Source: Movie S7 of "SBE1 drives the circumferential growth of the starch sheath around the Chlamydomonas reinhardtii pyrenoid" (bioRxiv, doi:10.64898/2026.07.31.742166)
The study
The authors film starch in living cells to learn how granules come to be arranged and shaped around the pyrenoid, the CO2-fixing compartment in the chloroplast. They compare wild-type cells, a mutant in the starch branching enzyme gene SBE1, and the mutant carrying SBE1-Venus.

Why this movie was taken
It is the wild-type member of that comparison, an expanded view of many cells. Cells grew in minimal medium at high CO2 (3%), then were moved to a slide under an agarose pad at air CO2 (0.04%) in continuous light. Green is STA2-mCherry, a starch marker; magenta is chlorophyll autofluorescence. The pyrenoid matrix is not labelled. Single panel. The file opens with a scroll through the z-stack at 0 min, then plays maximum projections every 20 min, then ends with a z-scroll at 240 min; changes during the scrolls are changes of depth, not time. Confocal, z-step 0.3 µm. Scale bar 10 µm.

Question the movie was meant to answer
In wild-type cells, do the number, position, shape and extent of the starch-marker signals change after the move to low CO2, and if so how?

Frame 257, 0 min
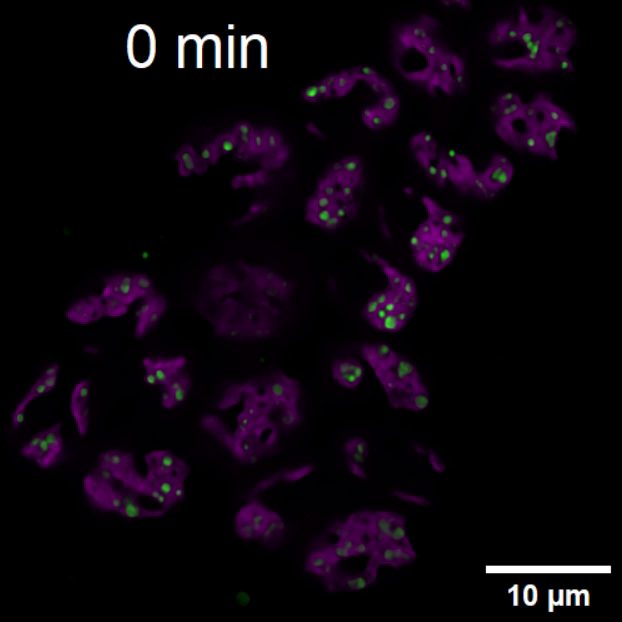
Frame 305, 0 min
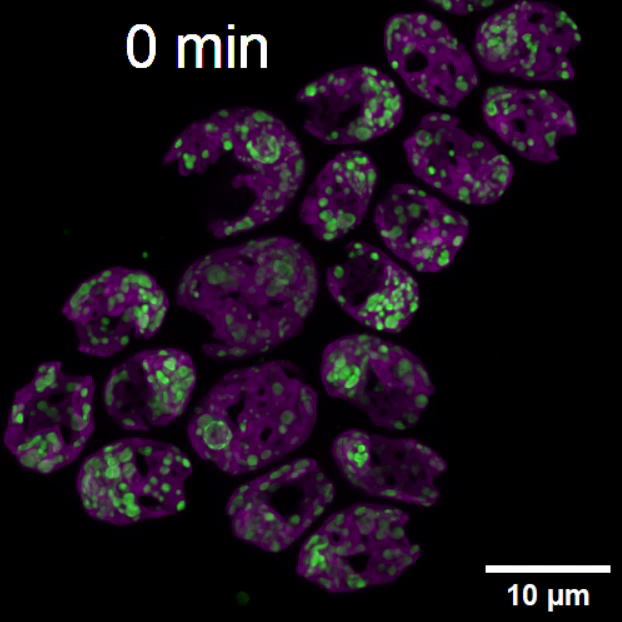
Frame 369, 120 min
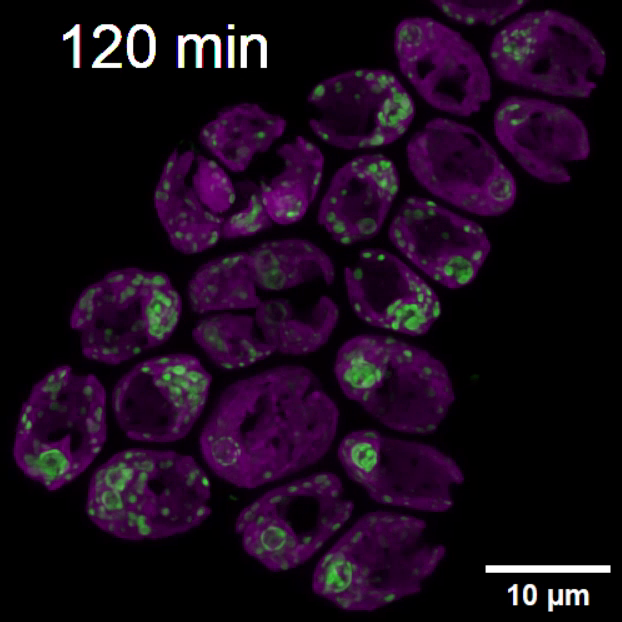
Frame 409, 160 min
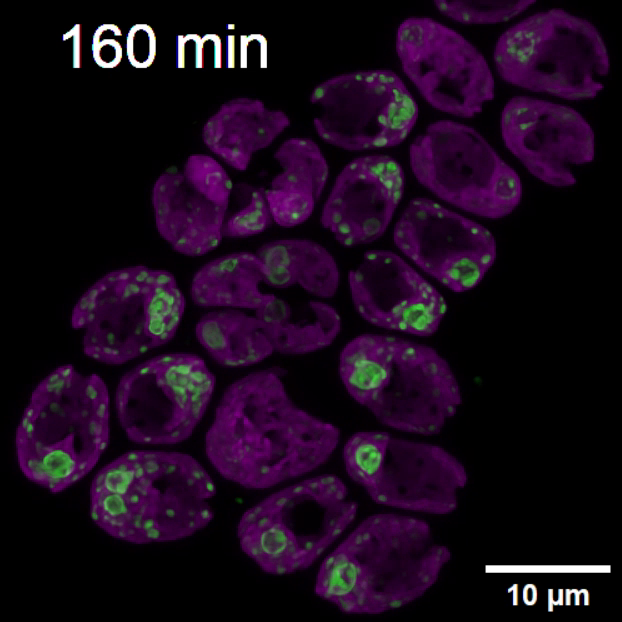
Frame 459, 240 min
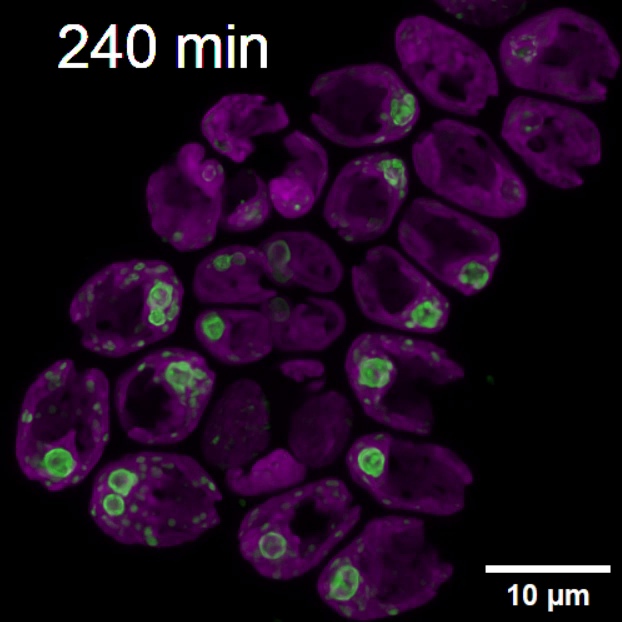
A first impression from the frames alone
A complete starch ring fades at nearly constant width before the chloroplast is fully cleaved. At 0 min this cell has the sharpest ring in the field. The ring becomes thinner and more beaded by 120 min, fades by 140 min and is absent by 160 min, when the chloroplast is notched but not yet halved. Neighbouring shells hold or brighten in the same frames. The sheath therefore seems to thin in place rather than shrink, split or be shared out. This contrasts with the central cell, whose rings persist through division, so two cells in one field follow opposite routes.

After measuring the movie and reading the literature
One dividing alga's starch shell fades in place
In 1 of 6 filmed dividing algae, the starch-marker shell around the pyrenoid faded to a quarter of its signal at an unchanged 2 µm diameter before the chloroplast was cut, while the rest of that cell's starch signal faded even sooner.

What cannot be tested comes first. Movie S7 has no matrix label, no independent starch stain and only projections between 0 and 240 min, so whether the starch itself went, and why, stays open.

Chlamydomonas surrounds its pyrenoid with starch plates when CO2 is scarce. The source paper concludes that dividing cells break this sheath apart and hand on the plates. The first reader saw a ring fade in place instead. I find that in 1 of 3 dividing cells in S7, and in 1 of 6 followed across S2, S3 and S7.

In that cell the fading is real. The ring stays 1.94-2.06 µm across to 140 min while its mean brightness falls from 122 to 35, far above the same fit at random places. Its signal is 0.25 at 140 min, 0.12 at 160 and 0.01 at 180. It becomes beaded. A broken arc survives at 160, so 'absent' belongs at 180; separate halves are first seen at 200. Three neighbouring shells end at 0.91-1.40.

Several results narrow the interpretation. With the whole cell segmented, signal outside the ring falls first: 0.33 against 0.57 in the ring at 80 min, 0.17 against 0.25 at 140. This replaces my earlier whole-cell figures, whose circles were misplaced. One of four non-dividing pyrenoids measured also fades, to 0.17, although the other three do not. The upper dividing cell's sheath breaks into plates that its products receive, as published, and the central cell shows persistent shells only from 60-80 min. At 240 min two products of the lower cell are dim flat ovals, so its health is doubtful. Wall thinning was not measured.

I favour loss of STA2-marked starch throughout this one cell, sheath included, with remnants dispersed as the chloroplast reshapes (about 50%). Bleaching of a sheath that has stopped growing is the strongest rival (about 25%): growing neighbours would hide it, and clipped display levels exaggerate late loss. A division-specific programme is less likely (about 15%), because five of six dividing cells did otherwise.

The paper's Figures 1, 2 and 4 and its supplementary text do not describe this cell; Figures 3, 5 and 6 were not opened. Nearest is the preprint itself: sheath disruption before cleavage is reported, fading in place is not. Matrix dissolution at division is known. What is left is a single-cell exception to plate inheritance. Filming labelled Rubisco and STA2 at full depth with a starch stain, in many dividing and non-dividing cells, would decide.

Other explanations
1. Bleaching of a sheath that no longer grows, starch still present (about 25%). For: fixed diameter; authors suggest bleaching of older plates; growing neighbours can hide bleaching, so their stability does not exclude it. Against: beading; disappearance of discrete granules; a neighbouring granule cluster at about 0.63 at 140 min (weak because tracking followed a local maximum).
2. Division-specific dismantling of the sheath before cleavage (about 15%). For: timing. Against: 5 of 6 dividing cells followed do not show it, stromal signal falls first, and a non-dividing pyrenoid fades.
3. Ring leaving the stack in depth as sole cause (about 5%). For: ring lies toward the deep end and reaches the last planes at 0 min. Against: it should narrow to a cap, but stays 1.98 µm to 140 min. Depth may contribute to the final 160-180 min step.
4. Sick or dying cell as sole cause (about 5%). For: 240 min products. Against: ordinary-looking chloroplast and furrow to 220 min.

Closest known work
Nearest: the source preprint (PMC13484568; text read from its supplied PDF): same marker, same CO2 shift, sheath disrupted before cleavage; its plates separate and are inherited. Left as new: one cell in which the ring dims in place at fixed diameter. PMC13086578 (KEY1; opened at passages): pyrenoid matrix dissolves and re-forms at division; passages returned do not treat the starch sheath. PMC13167743 (SAGA1/SAGA2; opened): no match for division, dividing or degrad. PMC7824393 and PMC8232753: found by search, abstract openings only, not opened; starch over the cell cycle in other green algae. PMC5671343 could not be opened.

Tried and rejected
Rescaling or uniform bleaching as sole cause: whole-field green falls to 0.53 but three shells stay at 0.91-1.40. Focus loss as sole cause to 140 min: constant diameter. Whole-cell totals in checks rejected for misplaced circles; redone by segmentation for the lower cell only, so no whole-cell totals are claimed for other cells. Granule tracks in a check that jumped are not used. S3 bright-pixel counts are not quoted as a result: about 1,760 near-white pixels persist throughout the late frames and are probably overlay lettering. A clean two-route contrast with the central cell: no clear complete ring at 0 min; hollow shells are clear from 60-80 min and then persist. The upper dividing cell, added after the first filing, starts with an open ring that deforms and breaks into plates carried into the products, the published route.

